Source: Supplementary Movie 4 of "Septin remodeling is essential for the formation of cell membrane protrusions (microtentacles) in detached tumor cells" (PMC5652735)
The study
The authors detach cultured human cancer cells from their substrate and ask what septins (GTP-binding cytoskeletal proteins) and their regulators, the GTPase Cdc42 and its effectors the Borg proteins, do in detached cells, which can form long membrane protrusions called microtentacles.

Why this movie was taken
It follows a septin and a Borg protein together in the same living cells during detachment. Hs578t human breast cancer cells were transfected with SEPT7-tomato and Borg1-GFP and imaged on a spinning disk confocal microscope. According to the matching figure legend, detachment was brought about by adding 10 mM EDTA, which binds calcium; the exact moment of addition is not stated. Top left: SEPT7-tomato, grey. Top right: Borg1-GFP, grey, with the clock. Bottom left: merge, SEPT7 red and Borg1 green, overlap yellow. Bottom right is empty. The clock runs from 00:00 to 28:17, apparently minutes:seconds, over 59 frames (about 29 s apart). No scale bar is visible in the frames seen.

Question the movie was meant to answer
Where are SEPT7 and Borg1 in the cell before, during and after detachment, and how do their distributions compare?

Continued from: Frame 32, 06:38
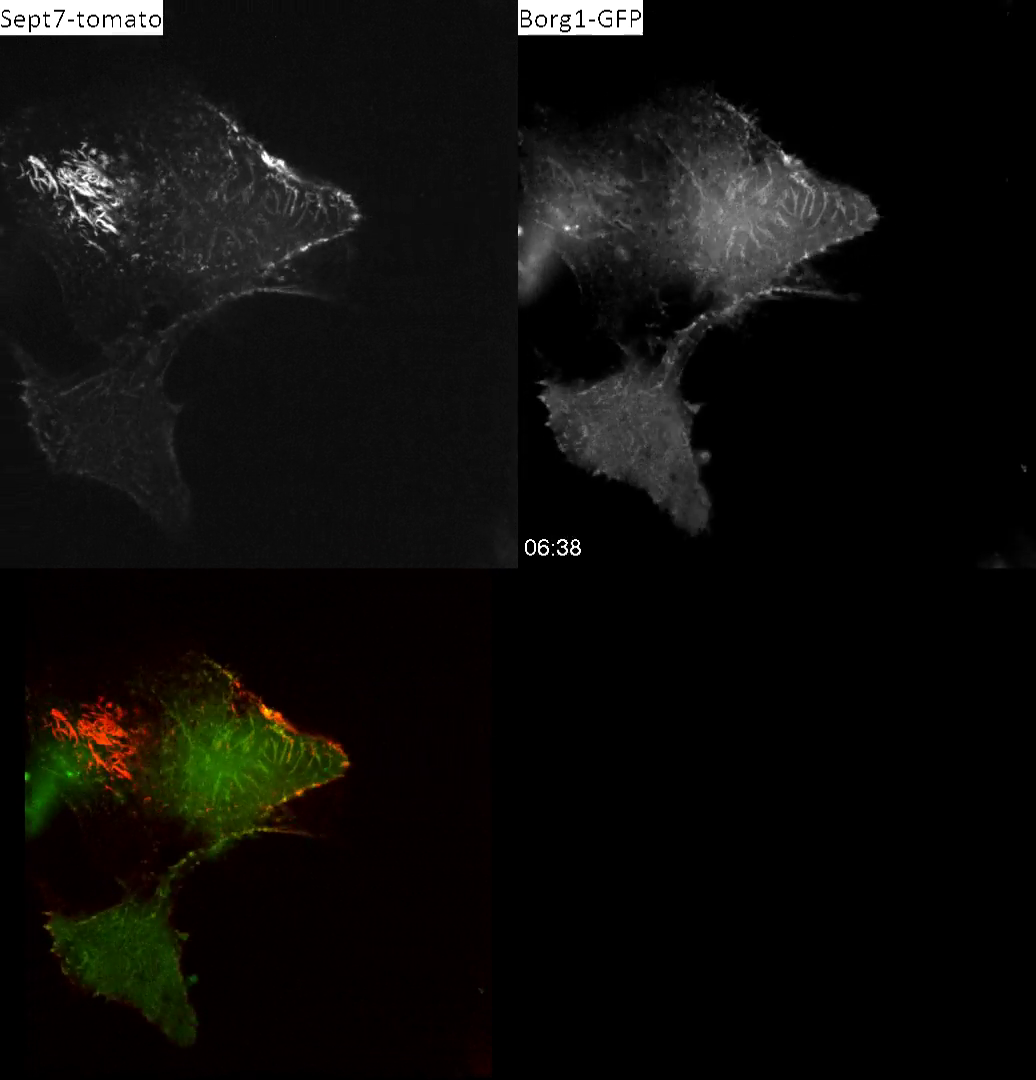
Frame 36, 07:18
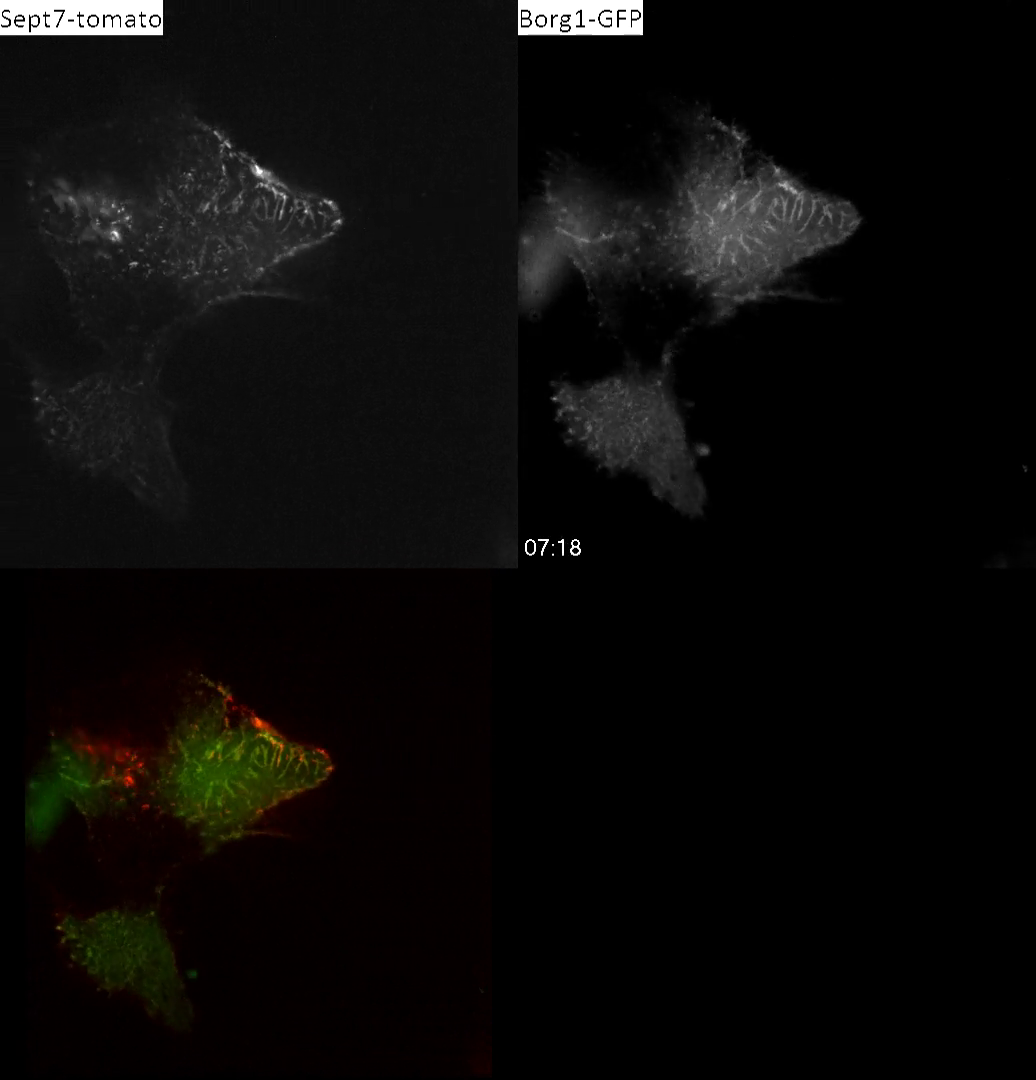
The upper cell's trailing side is now detaching as well: its far border, opposite the beak, comes fully into view by about 06:48 and moves inward. There the SEPT7-rich rods blur into a hazy patch with a few bright spots, while nearby SEPT7 ribs in the beak become clearer. Bleaching would not spare the ribs, so the rods are most likely rising out of the optical plane, although partial disassembly is possible. Borg1 does not increase there. A widening Borg1-poor gap now sets the rods apart from the beaked body, but a faint SEPT7-containing sheet with a continuous border still joins the two. The gap is therefore probably ventral surface arching off the substrate within one cell.

The beak's tip moves inward slightly, and its ribs remain double-labelled. The bridge to the lower cell dims abruptly by 06:48, leaving faint beads, probably as it thins or lifts.

The lower cell narrows, and both proteins persist in short, curled filaments, which fits slackening without separation of the pair. Its Borg1-containing bleb rounds up further while the cell edge withdraws from it. Long microtentacles are still not evident.

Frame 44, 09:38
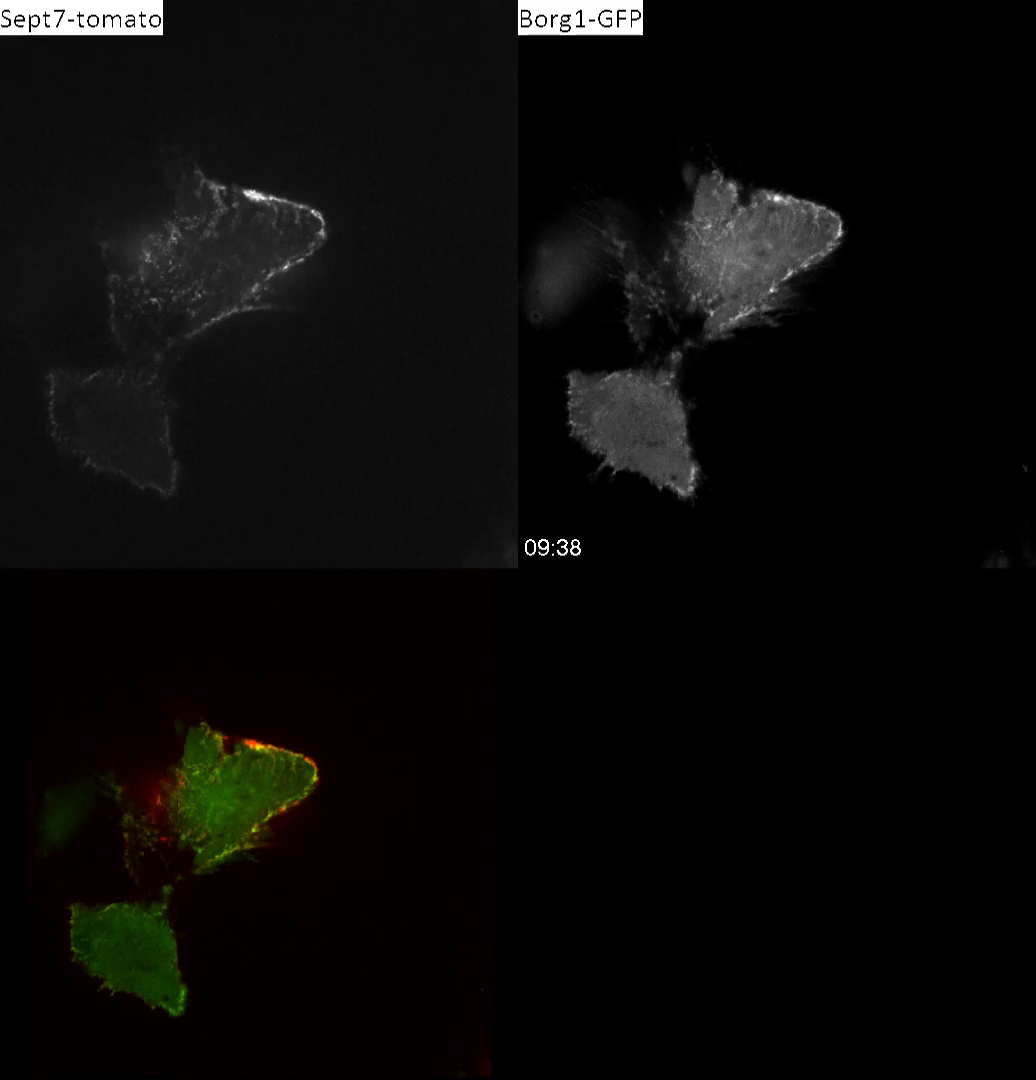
By the end of this interval, SEPT7 and Borg1 both line the cortex of the contracting cells as beaded rims, most continuously around the upper cell's beak. Until 08:19 the double-labelled ribs and short filaments hold on while the cells draw in, the upper cell's trailing side fastest. Recording then stops for about a minute. By 09:23 only rib stubs remain in the beak, and the lower cell's fine filaments give way to a rim around brighter diffuse Borg1, yet short double-labelled pieces persist in the upper cell's trailing half. This could be transfer from slack fibres to the cortex, but a section higher through thickened, tilted cells would also show cytosol bordered by cortex, and the refocus during the pause favours that for part of the change.

SEPT7 still exceeds Borg1 at the beak's upper edge, whereas Borg1 is relatively strong at the lower cell's shortened tip, so the pair shares the cortex unequally. Fine Borg1-containing spikes beside the upper cell's retracting arc, and straight threads from its trailing margin, are probably retraction fibres; early microtentacles cannot be excluded. The lower cell's bleb is almost invisible by 09:38, through shrinking or leaving the section.

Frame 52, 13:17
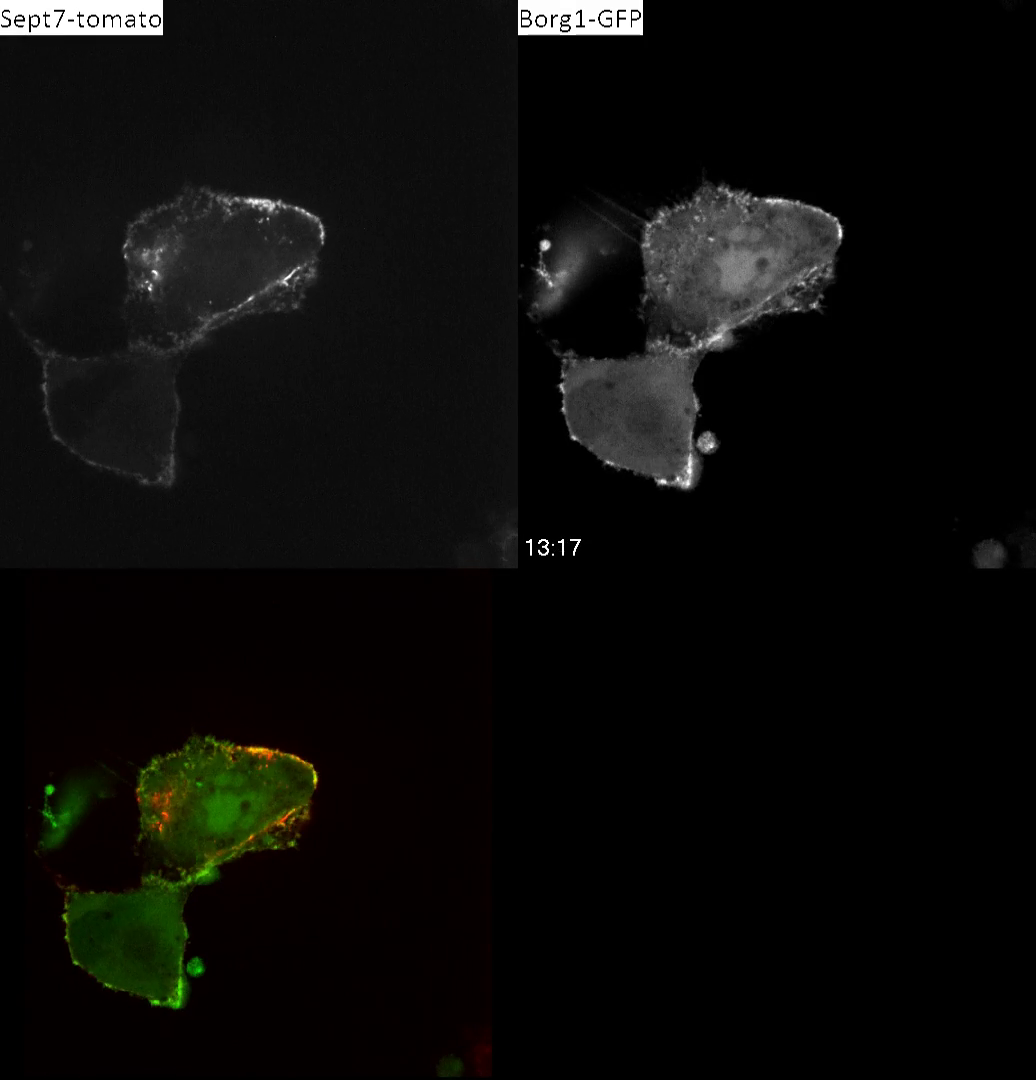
Both cells are rounding into thicker bodies, with SEPT7 and Borg1 now mainly in a shared cortical rim around a cytosol still rich in Borg1. The lower cell's rim is nearly continuous by 10:40, and its shortened tip stays relatively Borg1-rich. A large oval dim in both channels, probably the nucleus, appears inside that cell, which shows that the section passes through mid-cell. Few internal fibres remain, but this level would miss any at the base, so transfer to the cortex is unproven.

The upper cell's Borg1-poor gap fills with cytoplasm, with the SEPT7-rich patch inside its outline, as expected if the arched trailing part has been drawn into a rounder body. The patch is still Borg1-poor but now looks like irregular clumps rather than rods.

After 12:46 the long process beside the beak collapses into a crumpled lobe carrying both proteins, probably as its last anchor fails and surplus membrane folds. Straight Borg1-containing threads trail from the opposite margin, more likely retraction fibres than microtentacles. The lower cell's rounded Borg1-containing bleb, faintly visible again from 09:54 in its old place, brightens sharply at 13:17 with little SEPT7; it may be a lasting bleb or a shed vesicle.

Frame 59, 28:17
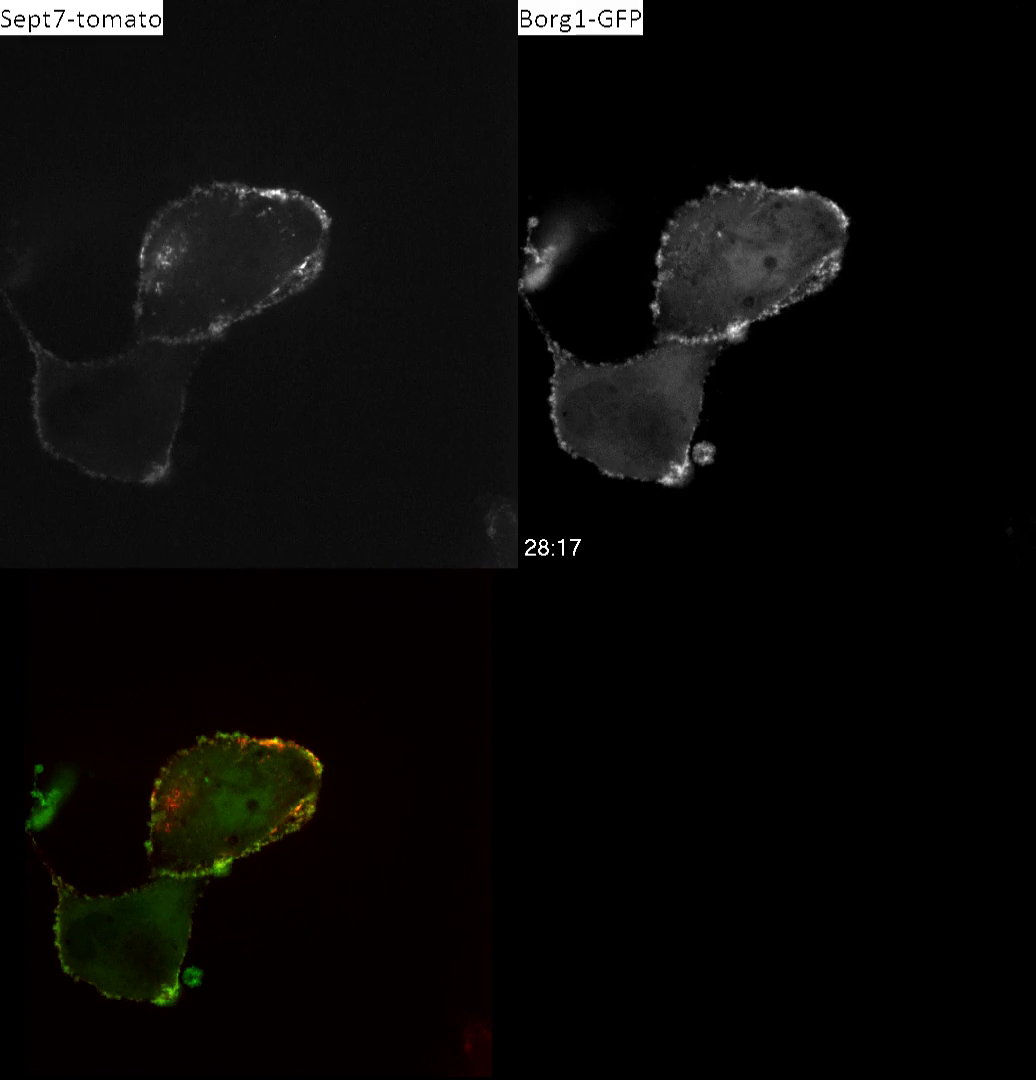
The septin–Borg pair ends in a studded cortical rim as detachment slows and the upper cell rounds into a smooth ovoid. Most of this happens by 21:17: its trailing threads fade, which supports their being retraction fibres, and the crumpled lobe folds back against the beak, leaving a double contour rich in both proteins. Short spikes give way to small knobs marked by SEPT7 and Borg1, probably excess membrane gathered into folds or tiny blebs over a contracted cortex. Short microtentacles cannot be excluded, but no long ones appear, although protrusions lacking both proteins would be invisible here.

The clumped SEPT7-rich patch shrinks to about half its area and into scattered puncta with little Borg1, suggesting slow disassembly, although focus or bleaching could contribute. From 17:47 the rims keep both signals nearly constant while the interior loses about a fifth, which bleaching alone would not do; continued cortical recruitment or a shifted section would.

The lower cell stays angular. A taut, beaded strand runs from its corner toward a Borg1-rich neighbour at the field's edge, so it is probably still tethered to that cell rather than only to the substrate. The rounded Borg1 body beside it persists, favouring a shed vesicle over a transient bleb.

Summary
Spread Hs578t cells hold SEPT7 and Borg1 on shared filaments, probably actin stress fibres tensioned between integrin adhesions; cation removal by EDTA should weaken those adhesions so contractility pulls the cell in. From 00:00 to about 01:56 both proteins mark straight fibres, a node and concave edge arcs. A recording pause with a field shift between 00:10 and 01:06 is the likeliest moment of EDTA addition. The first process lets go from about 02:06. The upper cell's margin starts to withdraw at about 02:56 and forms a beak by 05:38, while double-labelled fibres bend into slack ribs and SEPT7 gathers along the sides. The lower cell follows, starting by 04:18 and clearly by 04:38, and the upper cell's trailing side from about 06:48. Ribs persist at 08:19, and by 09:23 only stubs remain in the beak, while both proteins line the cortex. By 13:17 the cells are thicker and rounding. At 28:17 the upper cell is a smooth ovoid with a studded double-labelled rim; the lower is angular and apparently tethered to a neighbour. One Borg1-containing, SEPT7-poor bleb sits beside the lower cell from about 04:38, nearly vanishes around 09:38, and ends as a round, possibly shed body. The proteins probably redistribute with a collapsing actin cortex, though actin is unlabelled.

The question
The movie answers this partly. In spread cells (00:00) SEPT7 and Borg1 share fibres and arcs, but SEPT7 also forms Borg1-poor rods and Borg1 has a larger diffuse pool. During detachment (05:38–08:19) both stay on bending fibres and appear along the retracting margin; the correlation between their fine structures stays near 0.7 from spread fibres to the final rim, so neither visibly leaves first. In the rounded cells (28:17) both mark the cortical rim and its small knobs, with unequal ratios. Transfer from fibres to cortex is plausible but unproven here, because focal height changed, especially between 08:19 and 09:23. In the study's other SEPT7 movie (Supplementary Movie 1), SEPT7-GFP goes from filaments to a continuous cortical ring between 00:55 and 04:35, which supports redistribution. The unstated EDTA time leaves only the first two frames as a likely "before", and the residual tether means full detachment is not shown. No long microtentacles appear, but thin protrusions lacking both proteins would be missed, so their septin content remains untested.

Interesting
SEPT7 rods carry little Borg1, although what they have is in register with them, and they give way to clumps by 10:25 and puncta by 28:17. They may be a septin assembly that needs little Borg1, or an overexpression product; Borg1 itself can bundle septins (PMC5134998). The low Borg1 is clear; the fragmentation is moderately sure. Endogenous tagging, z-stacks and photobleaching recovery would test both.

The double-labelled fibres outlast their tension, curving into ribs between 05:38 and 08:19. Septin–Borg association may therefore not require a taut fibre, or its release may simply be slow. I am fairly sure of the bending, less of the cause. Myosin inhibition should relax the fibres without EDTA, and since rounding of HeLa cells in EDTA needs ROCK (PMC10165398), combining the two with actin imaging would separate tension from cation loss.

The rim ends in knobs, and the lower cell's shortened tip stays relatively Borg1-rich. Knobs could be folded surplus membrane, retracting blebs or short microtentacles. SEPT7 knobs also form at injured membranes, but that needs calcium (PMC11387490), which EDTA should remove. The tip could reflect local Cdc42 activity or thicker cortex. All these readings are speculative. Membrane, actin and tubulin labels, a Cdc42 sensor and a Borg1 mutant unable to bind Cdc42 would help.

